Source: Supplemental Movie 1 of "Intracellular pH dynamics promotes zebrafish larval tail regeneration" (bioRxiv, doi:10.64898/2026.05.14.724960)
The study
The authors cut off the tail tip of zebrafish larvae at 3 days post-fertilization and test what intracellular pH does in the response, partly by treating larvae with EIPA, a drug that blocks Na+/H+ exchangers. Among other things, they track neutrophils, the earliest myeloid cells to arrive at the wound.

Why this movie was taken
It is the pre-amputation recording of a vehicle control larva (1% DMSO, no EIPA), part of a set that also includes amputated and EIPA-treated tails. The larva is live, anesthetized and mounted in agarose in side (sagittal) view, at room temperature. It carries Tg(mpx:dendra2), marking neutrophils (orange), and Tg(cdh1:cdh1-tdTomato), marking cell membranes (grey). Single panel; each frame is a maximum projection of a spinning-disk confocal Z-stack. Frames are 2 min apart, 10 frames, with the printed clock running from 00:00 to 00:18 (hh:mm). Scale bar 50 µm.

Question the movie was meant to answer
Where are the neutrophils in an uncut, control-treated tail, and how, if at all, do they move over this period?

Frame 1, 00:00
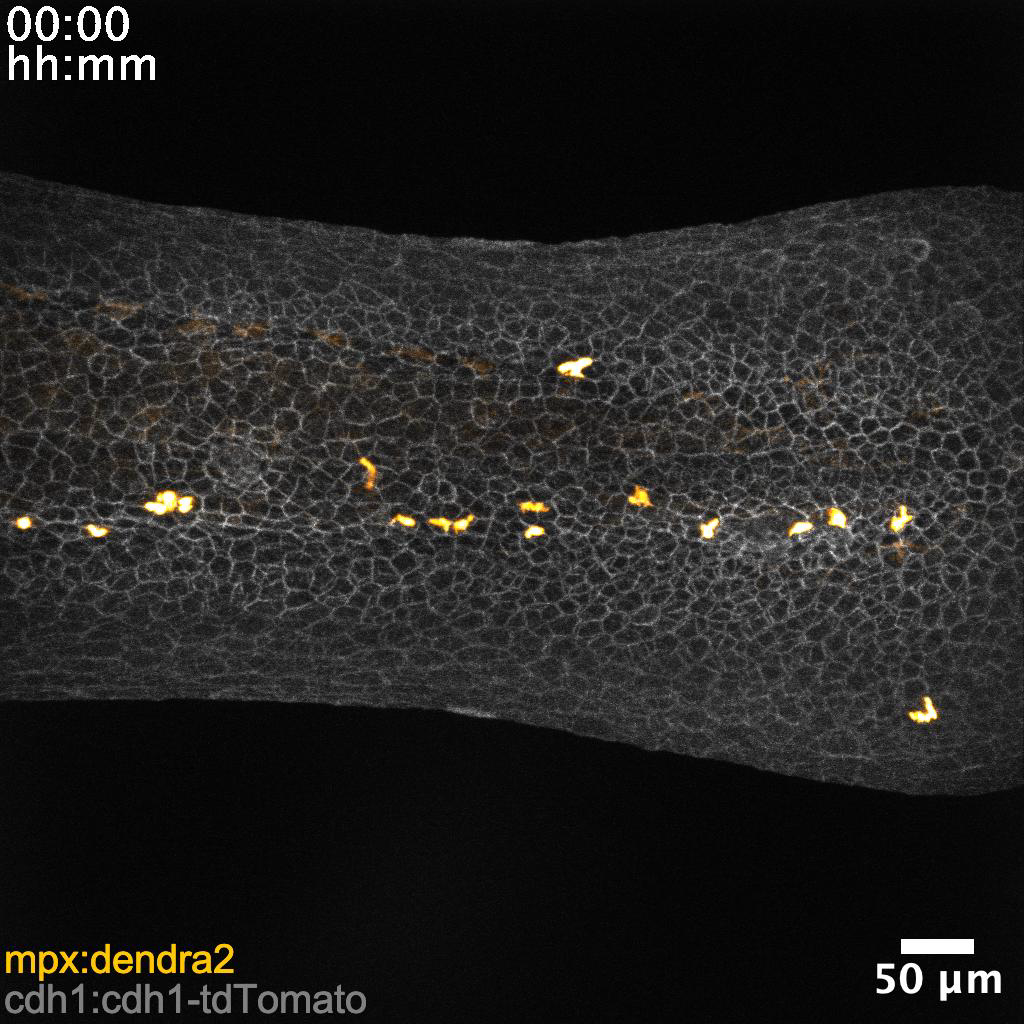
This is the uncut tail of a 3-day larva. A continuous epidermis wraps muscle, notochord and vessels and extends above and below them as thin fin fold. E-cadherin (cdh1-tdTomato) outlines closely fitted epithelial cells, and two tight clusters of small cells are probably lateral-line neuromasts. Neutrophils, marked by mpx:dendra2, patrol such tissue by extending actin-rich protrusions. When the epithelium is breached, signals such as hydrogen peroxide and chemokines are known to draw them to the wound. Na+/H+ exchangers expel protons, and in other migrating cells the resulting higher internal pH supports actin remodelling. The study tests that pH control with EIPA; this DMSO larva supplies the uninjured baseline.

At this moment the epidermis is intact and the neutrophils show no gathering at any fin edge. Most of the roughly 17 or 18 cells lie in a row along the ventral side of the trunk, a position that fits the caudal hematopoietic tissue and the caudal vessels, although the projection cannot separate tissue from vessel lumen. One cell sits near the dorsal muscle margin and another is alone in the ventral fin fold. Some are compact; others, including the fin-fold cell, are bent or lobed, suggesting they can crawl, but one frame cannot show movement. The fainter, diffuse signal in the trunk is probably autofluorescence or pigment cells.

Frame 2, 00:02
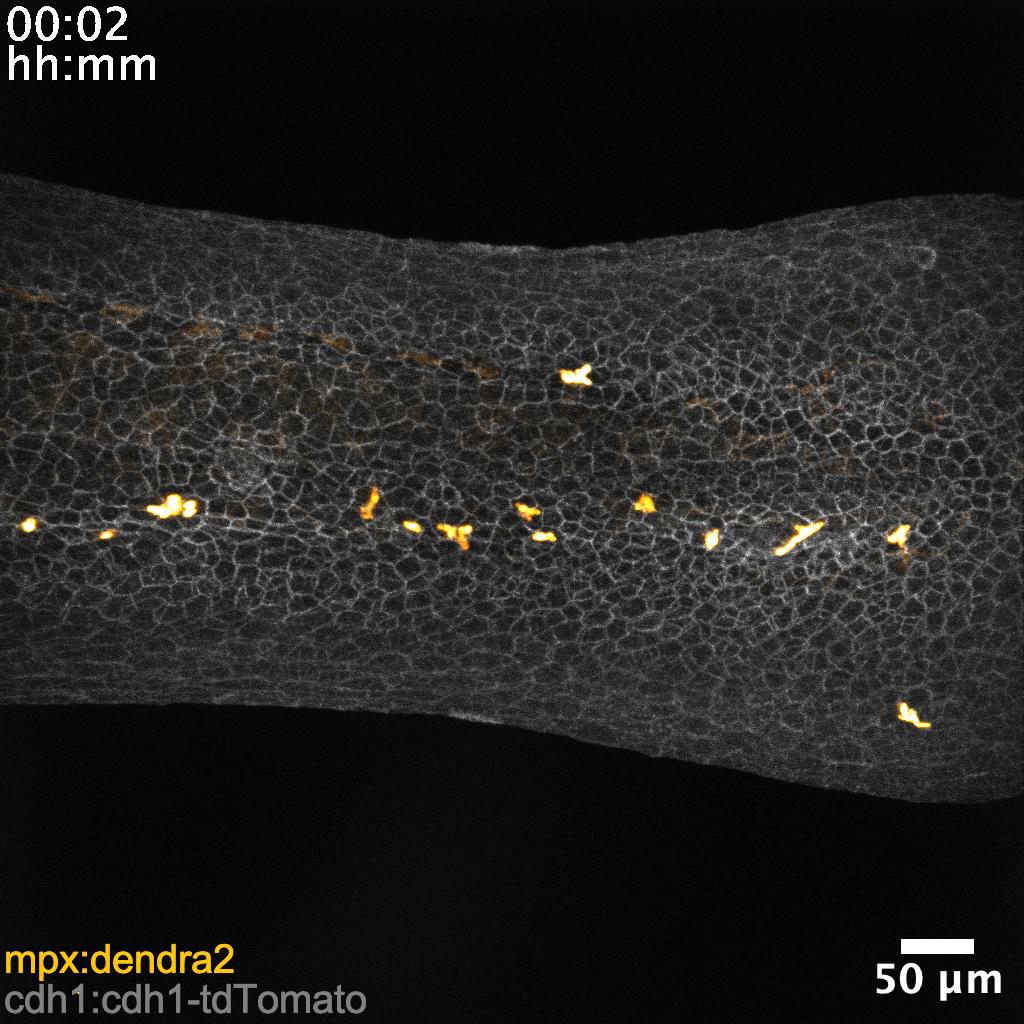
Several neutrophils are crawling while others stay put, so the uninjured tail has local patrolling rather than recruitment. Measured against the epithelial outlines, because the whole tail drifts slightly, the cell just dorsal to the ventral row has moved about 18 µm ventrally and now lies close to it. That is roughly 9 µm/min, within the range known for crawling larval neutrophils. The lone fin-fold cell has rearranged its lobes and shifted about 13 µm headward. Such shape changes probably reflect actin-driven protrusion at the front and myosin contraction at the rear.

Beside the caudal neuromast-like cluster, two separate neutrophils have given way to one continuous shape about 40 µm long. They are probably stretched and touching or overlapping in projection; one long cell with its neighbour gone is also possible. The dorsal cell and several in the row barely travel, though some change outline. The epidermis remains intact, and movements share no common direction, giving no sign of a wound-like attractant gradient.

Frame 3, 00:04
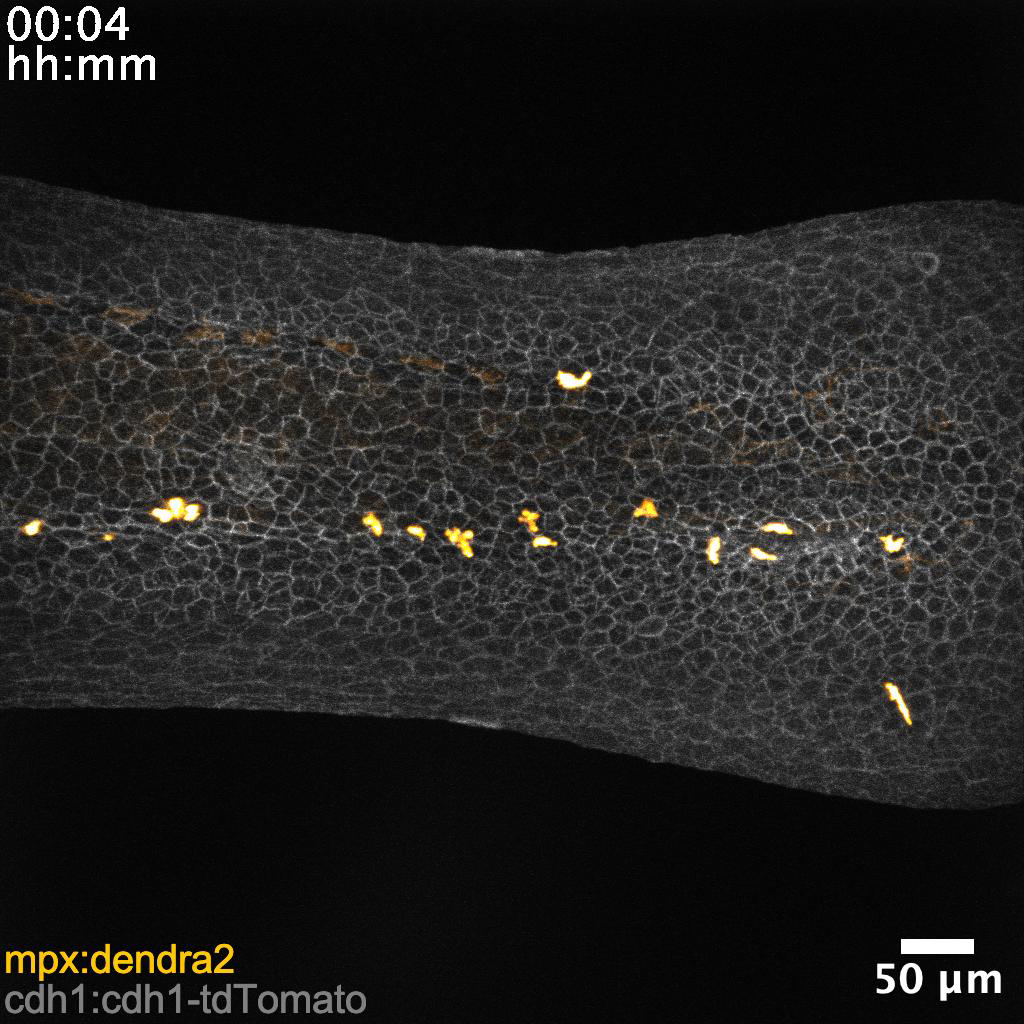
The two neutrophils beside the caudal neuromast-like cluster have separated, so the long shape at 00:02 was two cells touching or overlapping, not one stretched cell. Matched to the nearer ends of that shape, both have crawled roughly 20 µm headward, about 10 µm/min, and now lie on separate paths. Such brief encounters are compatible with patrolling and need no clustering signal.

The fin-fold neutrophil has changed from lobed to a straight rod about 30 µm long and has moved roughly 17 µm headward and dorsally. This probably reflects one dominant actin-rich front replacing competing protrusions. The cell that was crawling down from above the row covers another 10 µm ventrally, enters the row and becomes more compact, while the dorsal cell and the anterior cluster reshape but barely travel. Near the anterior end, one row cell has been dimming in place since 00:00, perhaps as it sinks deeper.

The caudal movers share a headward component, yet this leads away from the tail tip, and the epidermis stays intact. Two minutes is too short to call it directed migration.

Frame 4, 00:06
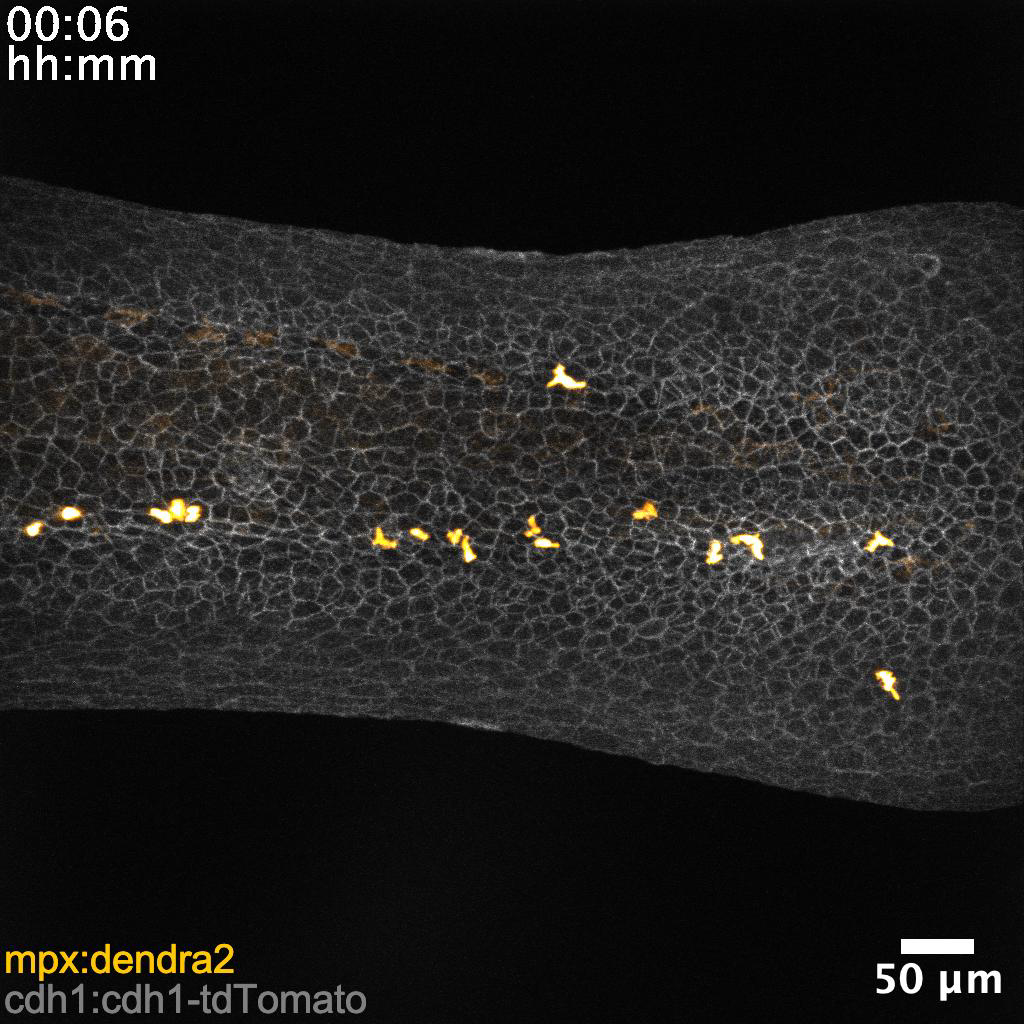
The caudal neutrophils keep crawling in an uninjured tail. The fin-fold cell continues headward and dorsally, about 16 µm in two minutes, but its rod has shortened into a broad front with a thin trailing tail. The rear advanced further than the front, as expected if myosin contraction pulls in the tail after the front extends.

Beside the caudal neuromast-like cluster, the two neutrophils again form one arched shape. The upper cell has probably crawled about 20 µm headward to meet or overlap the slower lower cell. The most caudal cell in the row shifts about 10 µm headward. In contrast, the cell that had just entered the row from above keeps going, about 12 µm ventrally and tailward, weakening any idea of a shared headward cue.

A bright neutrophil now lies near the anterior end of the row where none was visible. About 30 µm caudal to it, the cell that had been dimming in place has almost faded out. The bright cell could be that one resurfacing elsewhere, or another that arrived from a vessel or from deeper tissue. The dorsal cell extends three arms with little travel.

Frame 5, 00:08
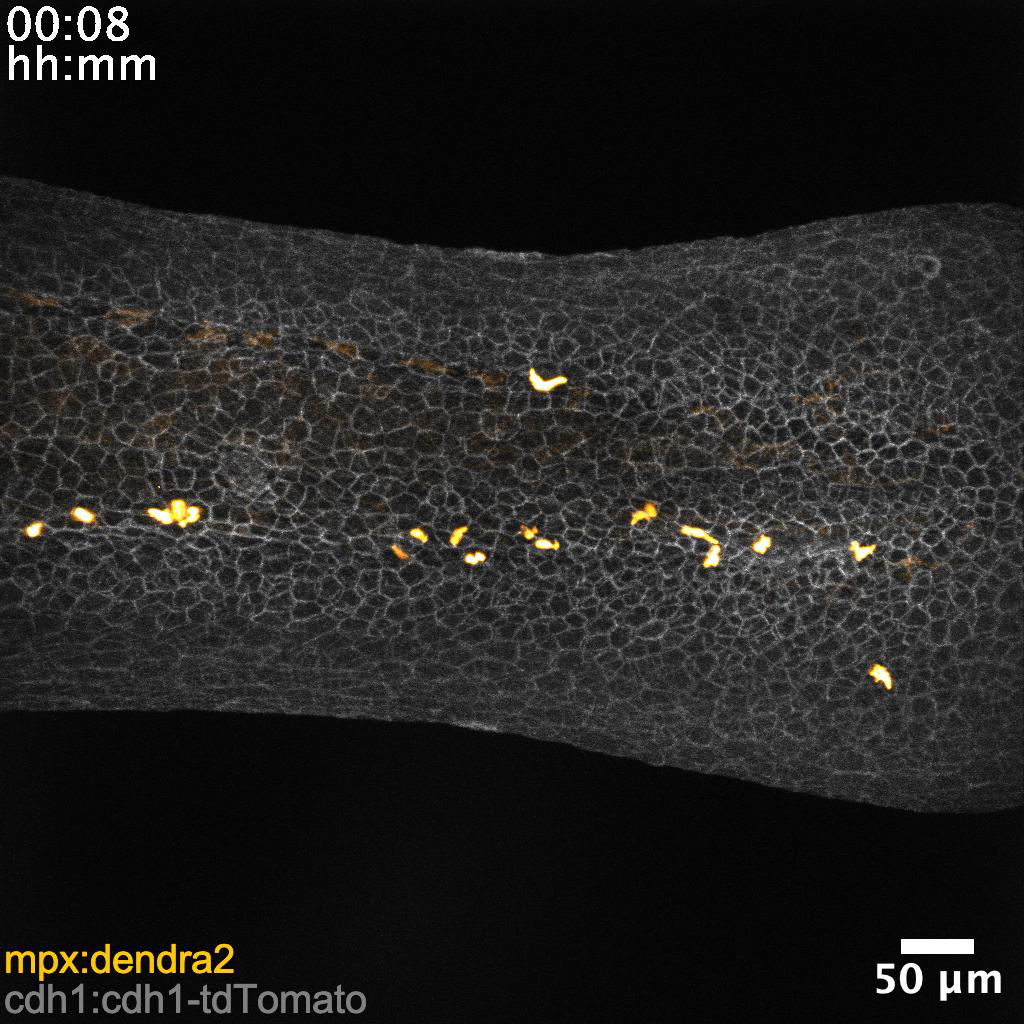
Neutrophils in the uncut tail keep patrolling individually, and one that had been slow has begun to travel. The dorsal cell shifts about 13 µm headward while its three arms resolve into a bent, two-ended body. Its leading and trailing ends advance by similar amounts, so it has truly moved, probably because one protrusion won out over the others.

The arch beside the caudal neuromast-like cluster splits, supporting the two-cell reading. A compact cell stays behind while its partner, now elongated, moves about 25-30 µm headward, the fastest displacement this interval, and meets a third neutrophil that hardly moves. The most caudal row cell goes about 13 µm headward and ventrally; the fin-fold cell slows to roughly 8 µm.

Farther anterior, one cell moves about 9 µm tailward. The neutrophil that had entered the row from above passes out of its ventral side, another 13 µm ventrally and tailward, and its signal shrinks and fades, perhaps because it has moved deeper. The anterior cluster only reshapes. With an intact epidermis, these mixed directions favour local patrolling over a tail-wide attractant.

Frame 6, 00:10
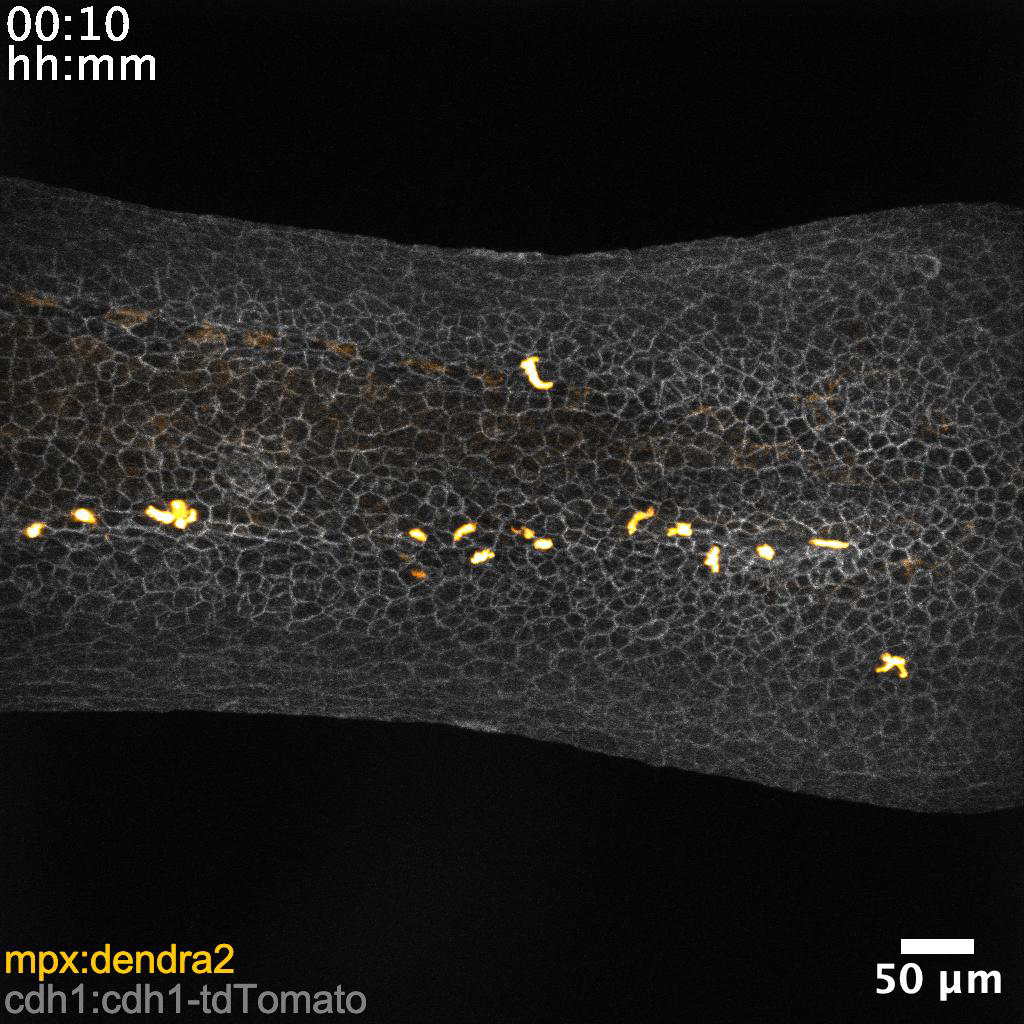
Neutrophils in the uninjured tail change direction as readily as shape. The fin-fold cell, headward-bound until now, replaces its compact body with about four arms and shifts roughly 11 µm tailward and dorsally. Several actin-rich protrusions probably compete again, as expected when no steady external gradient stabilises one front.

The most caudal row cell does the opposite. Its branched body becomes a straight rod about 25 µm long as it moves some 20 µm headward, the fastest clear run of this interval, so one front has probably won. The elongated cell that met the stationary neutrophil at 00:08 separates, shortens and continues about 13 µm headward, another transient encounter.

The dorsal cell pivots dorsally while its front broadens and its rear pulls in. The dim cell that has passed through the row probably moves about 20 µm farther ventrally and tailward, leaving a faint trace behind it, and now lies about 25 µm ventral to the row. Several neighbours and the anterior cluster barely travel. The epidermis remains intact, and these divergent paths still look like patrolling.

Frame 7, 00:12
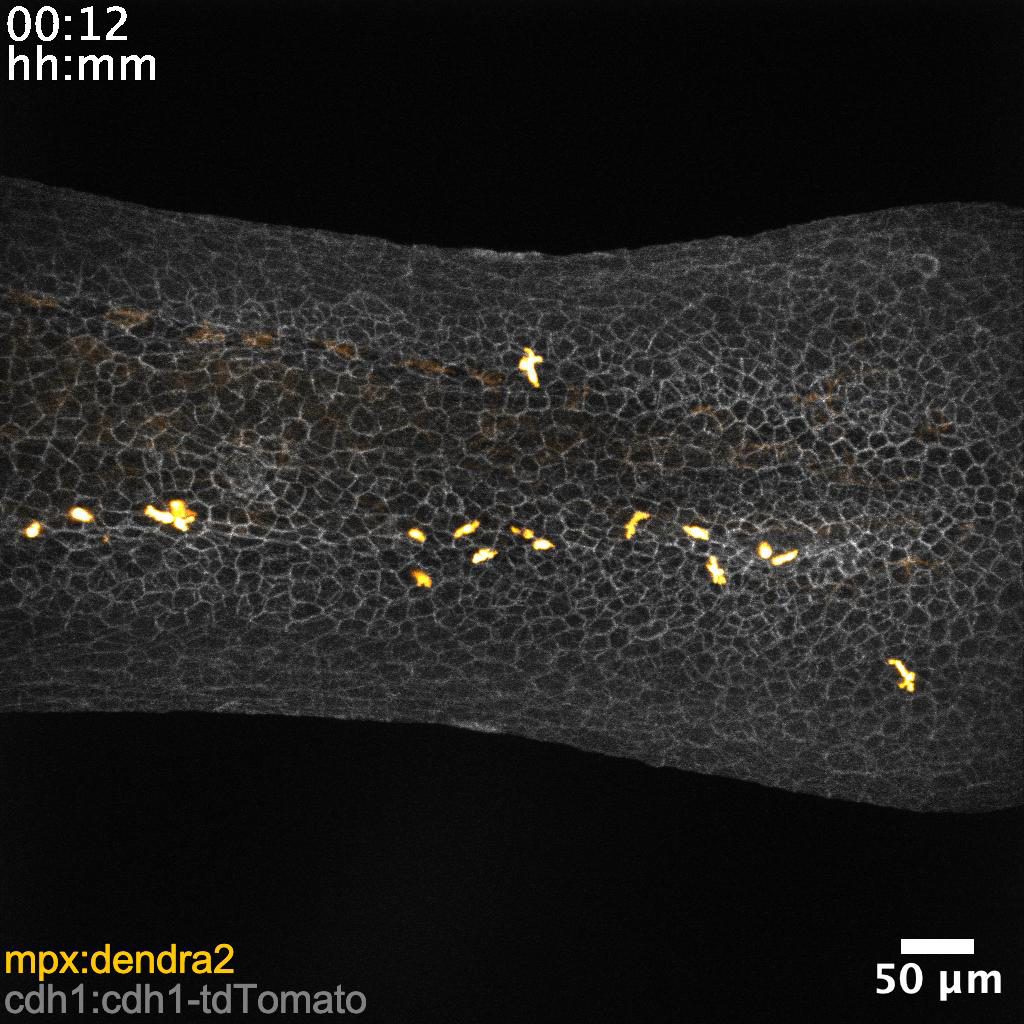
The neutrophil that ran headward as a rod keeps its polarity and speeds up. It travels about 32 µm headward and slightly ventrally (roughly 16 µm/min, at least as fast as any run so far), shortens to about 18 µm and now lies against the compact cell beside the caudal neuromast-like cluster. That cell does not move, so this could be another passing encounter.

The fin-fold neutrophil sustains its reversal, moving about 11 µm tailward and now ventrally. Its arms resolve into a knobbed tailward end and a thin headward extension, probably the new front and a rear not yet pulled in. The elongated cell that went headward in the last interval probably turns back too, going about 12 µm tailward as a smooth spindle.

The previously stationary neutrophil just anterior to the neuromast-like cluster stretches and moves about 9 µm ventrally, starting to leave the row. The dorsal cell branches again but barely travels. The dim cell ventral to the row brightens and fills out, perhaps by gathering its body together or moving nearer the surface. The remaining row cells and the anterior cluster stay put. With intact epidermis and opposed paths, no shared attractant is evident.

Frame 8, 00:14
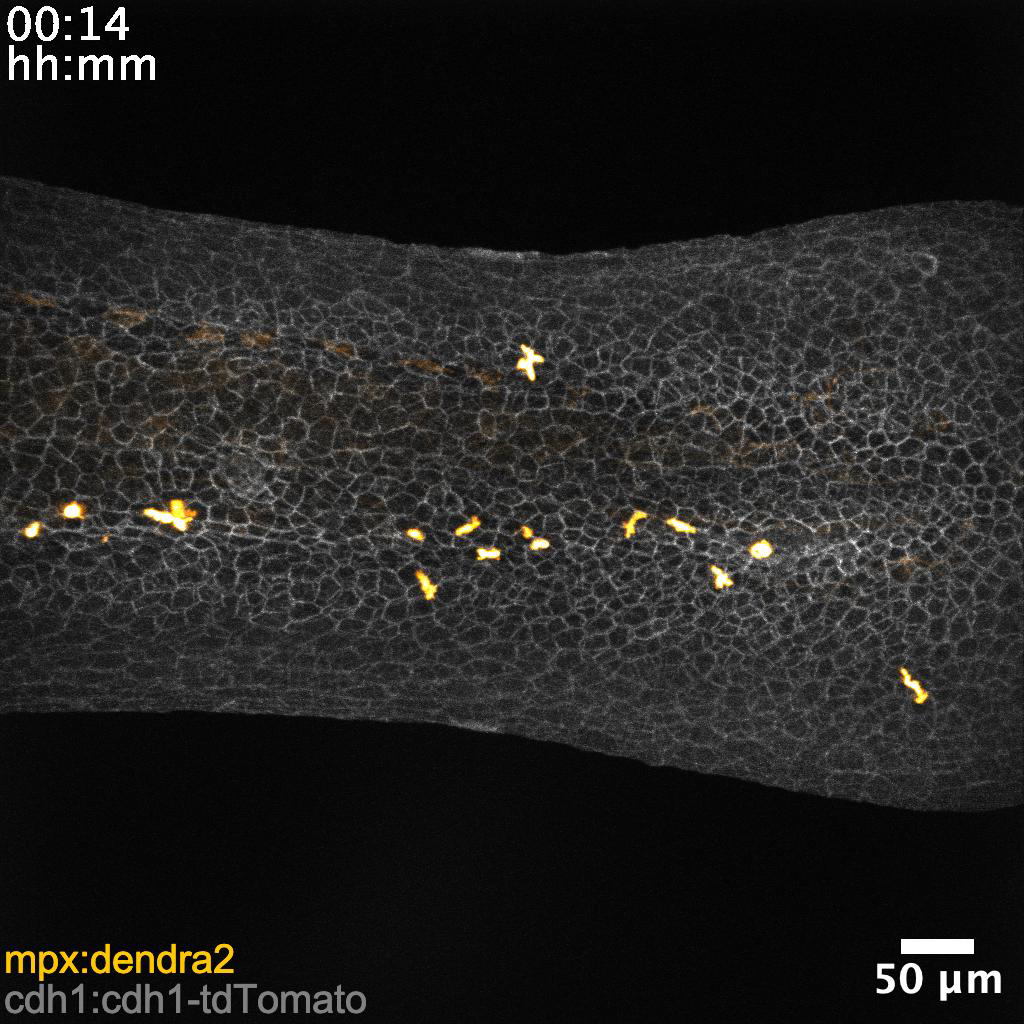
The compact cell beside the caudal neuromast-like cluster and the neutrophil that had run up to it now appear as one larger, rounded body about 14 µm across. The runner has probably continued headward and rounded up over or against its neighbour. The projection cannot show whether they touch, and one may instead have left the imaged depth.

The fin-fold neutrophil keeps its tailward and ventral course for another 11 µm. Its thick tailward end advances about 13 µm and its thin headward end about 10 µm, supporting the earlier front-rear reading. The spindle-shaped cell that had turned tailward now returns about 12 µm headward, so its reversal did not last.

Ventral to the row, the previously dim cell regains full brightness and elongates ventrally and tailward to about 20 µm. The neutrophil just anterior to the neuromast-like cluster also continues ventrally, about 7 µm, while in mid-row another pulls in its thin headward extension. The dorsal cell still bears several arms with little travel, and the anterior cluster stays put. The epidermis remains intact, and individual polarity persists or flips without a shared direction, still consistent with local patrolling.

